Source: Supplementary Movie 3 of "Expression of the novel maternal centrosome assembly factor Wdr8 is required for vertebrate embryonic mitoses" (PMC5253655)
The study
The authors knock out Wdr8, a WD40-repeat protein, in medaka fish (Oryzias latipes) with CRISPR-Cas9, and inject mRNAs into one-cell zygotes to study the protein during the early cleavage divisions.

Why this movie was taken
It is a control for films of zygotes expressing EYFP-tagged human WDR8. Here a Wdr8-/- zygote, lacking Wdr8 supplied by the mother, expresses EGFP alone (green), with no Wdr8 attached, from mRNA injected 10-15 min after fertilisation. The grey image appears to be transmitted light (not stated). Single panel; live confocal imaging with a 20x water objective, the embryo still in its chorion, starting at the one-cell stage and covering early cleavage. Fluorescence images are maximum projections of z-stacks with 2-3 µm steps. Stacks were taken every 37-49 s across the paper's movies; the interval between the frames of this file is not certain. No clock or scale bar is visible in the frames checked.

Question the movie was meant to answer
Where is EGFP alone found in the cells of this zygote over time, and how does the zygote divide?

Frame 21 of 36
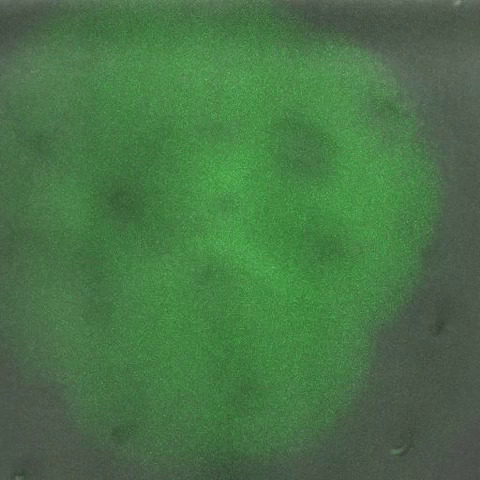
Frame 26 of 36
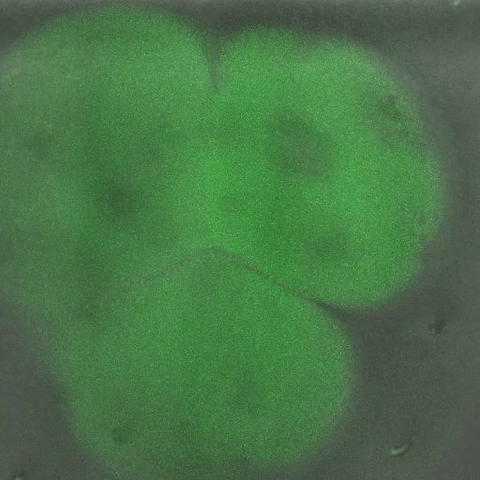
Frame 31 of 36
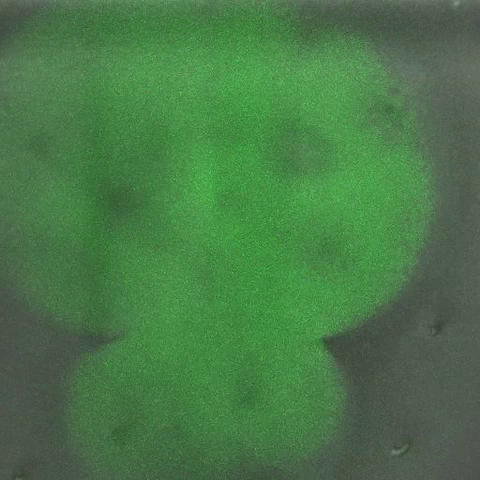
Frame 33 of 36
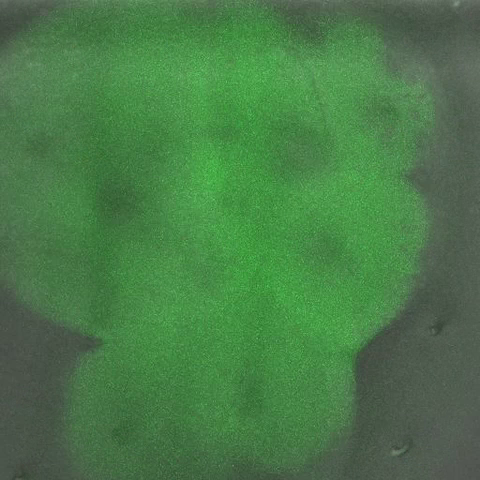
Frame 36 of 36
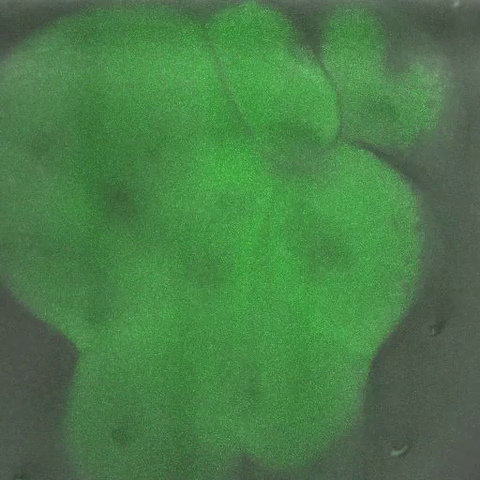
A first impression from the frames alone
The lobe that later breaks up most already carries extra, uncompleted notches in the first burst. Seen: during the first burst a small notch interrupts the outer margin of this lobe (frames 21-25), and a shallow scallop appears on its top edge (about 24-26). Both are smoothed by about 27-28. In the second burst this lobe gives rise to most of the small pieces, while the other upper lobe stays largely whole and the lower domain has mainly one notch. The new inner line begins near the earlier top scallop, but the new side notch is clearly higher than the earlier outer notch. Inference: surplus asters may have gone unequally into this lobe, so the first round may have had more than three domains, with weaker sites failing to furrow. The far upper lobe lies partly outside the field, so its furrows may be missed.

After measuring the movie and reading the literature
A small extra notch comes and goes
In one fish egg lacking maternal Wdr8, one part of the cell made a small extra notch during the first visible round of cleavage that smoothed out and was not reused in the next round; the film cannot show what caused it, or whether notches foretell which part later breaks up.

What cannot be tested comes first. EGFP alone marks no centrosome, nucleus or contractile ring, so neither surplus asters nor their unequal sharing can be checked here. With one embryo, two visible lobes and a third cropped, the film cannot support the claim that notches foretell which lobe breaks up.

The outer notch itself is there. The margin dent averages 1.9 px in frames 10-20, 6.1 px in frames 21-25 (peak 9.1) and -0.3 px in frames 27-31. The time course appears at 4 of 4 thresholds, but the notch is clearly separate from other sites at only 2 of 4 (seen). It is minor beside the main furrow, at 20-36 px. It is not reused: the later side cleft opens about 70 px higher. A dent of similar size lies beside a dark body on the same margin, which weakens the case that every dent is a furrow.

The top scallop was described partly wrongly. It does not smooth away by frames 27-28; a dent stays at x 307-316 through frame 31, and the later cleft opens at that position. But a knee is already there in frames 19-21, before furrowing, so calling the early scallop a furrow is inference.

Selectivity fails. The lower lobe also carried a scallop in the first burst, at the site of its later notch, though near the image border, where two measures disagree. The upper right lobe does make three margin clefts against one in the lower lobe.

In Movie 4, a non-rescued embryo, one notch reaches 18.6 px, drops to 6.2 px in one frame, and a line returns close by. Nothing similar was seen by eye in the wild-type or rescued films, but their margins are too noisy for this to count as absence.

The best reading, at about 60%, is a weak furrow that began and regressed. It fits the source paper's statement that this embryo divided disorderly with cytokinesis failure, and its multipolar spindles and dispersed centrosomes. Passive buckling beside the main furrow remains possible. So does an earlier failed division, suggested by faint dents from frame 11, although the paper plots no first-cycle failures for this cross.

Regressing border furrows are known in multinucleate Dictyostelium. What is left is a small descriptive detail of a reported phenotype. Filming the whole disc with centrosome, nuclear and ring markers in several embryos would decide the cause.

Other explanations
(a) Passive buckling of the cortex while the neighbouring furrow contracts, about 25%: it lies near the furrow and fades as that lobe rounds. Against: one local dent that keeps its place for five frames. (b) Focus, projection or rim-body artefact, about 15% for the outer notch (weaker at high thresholds; a similar dent lies beside a dark body), about 40% for the top scallop (knee present before furrowing). (c) Separate from these: a failed earlier round, about 25%. Faint dents at the main furrow site from about frame 11, with rounds starting near 21 and 32, suggest equal spacing; the 'first burst' would then be cycle 2 and several domains expected without unequal sharing. Against: Supplementary Fig. 4 plots 0% first-cycle failure in all 10 double-mutant clutches, the dents are near noise, and frame spacing is uncertain. (d) Visibility: the right margin is the clearest, and the upper left lobe is cropped.

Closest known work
Nearest opened: PMC9016623, multinucleate Dictyostelium: furrows start at the border in aster-free zones, and one cell 'initially formed four furrows' of which three regressed. Same: several border furrows, some regressing. Differs: organism, labelled asters, one mitosis. PMC5253655 (source, opened): same embryo class and disordered cleavage; no transient notches in the passages read. PMC10834446 (opened): medaka; two centrosomes suffice for a furrow even without chromosomes. PMC2686166 (opened): zebrafish maternal Aurora B mutant; shortened medial furrows lacking distal parts, unlike these marginal notches. PMC7349700 (abstract only): unilateral furrows in multinucleate cells. Lead not opened: zebrafish cellular atoll (Sas-6). Left as new: only the site-by-site record of one transient notch in one medaka embryo.

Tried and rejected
A whole-mask closing measure found the main furrow but missed the outer notch; the polar chord measure found both. Margin sharpness as a cycle clock was confounded by focus and rising EGFP. Margin kymographs of Movies 1 and 2 were too noisy to exclude small dents. Times in minutes were not used because frame spacing is uncertain.

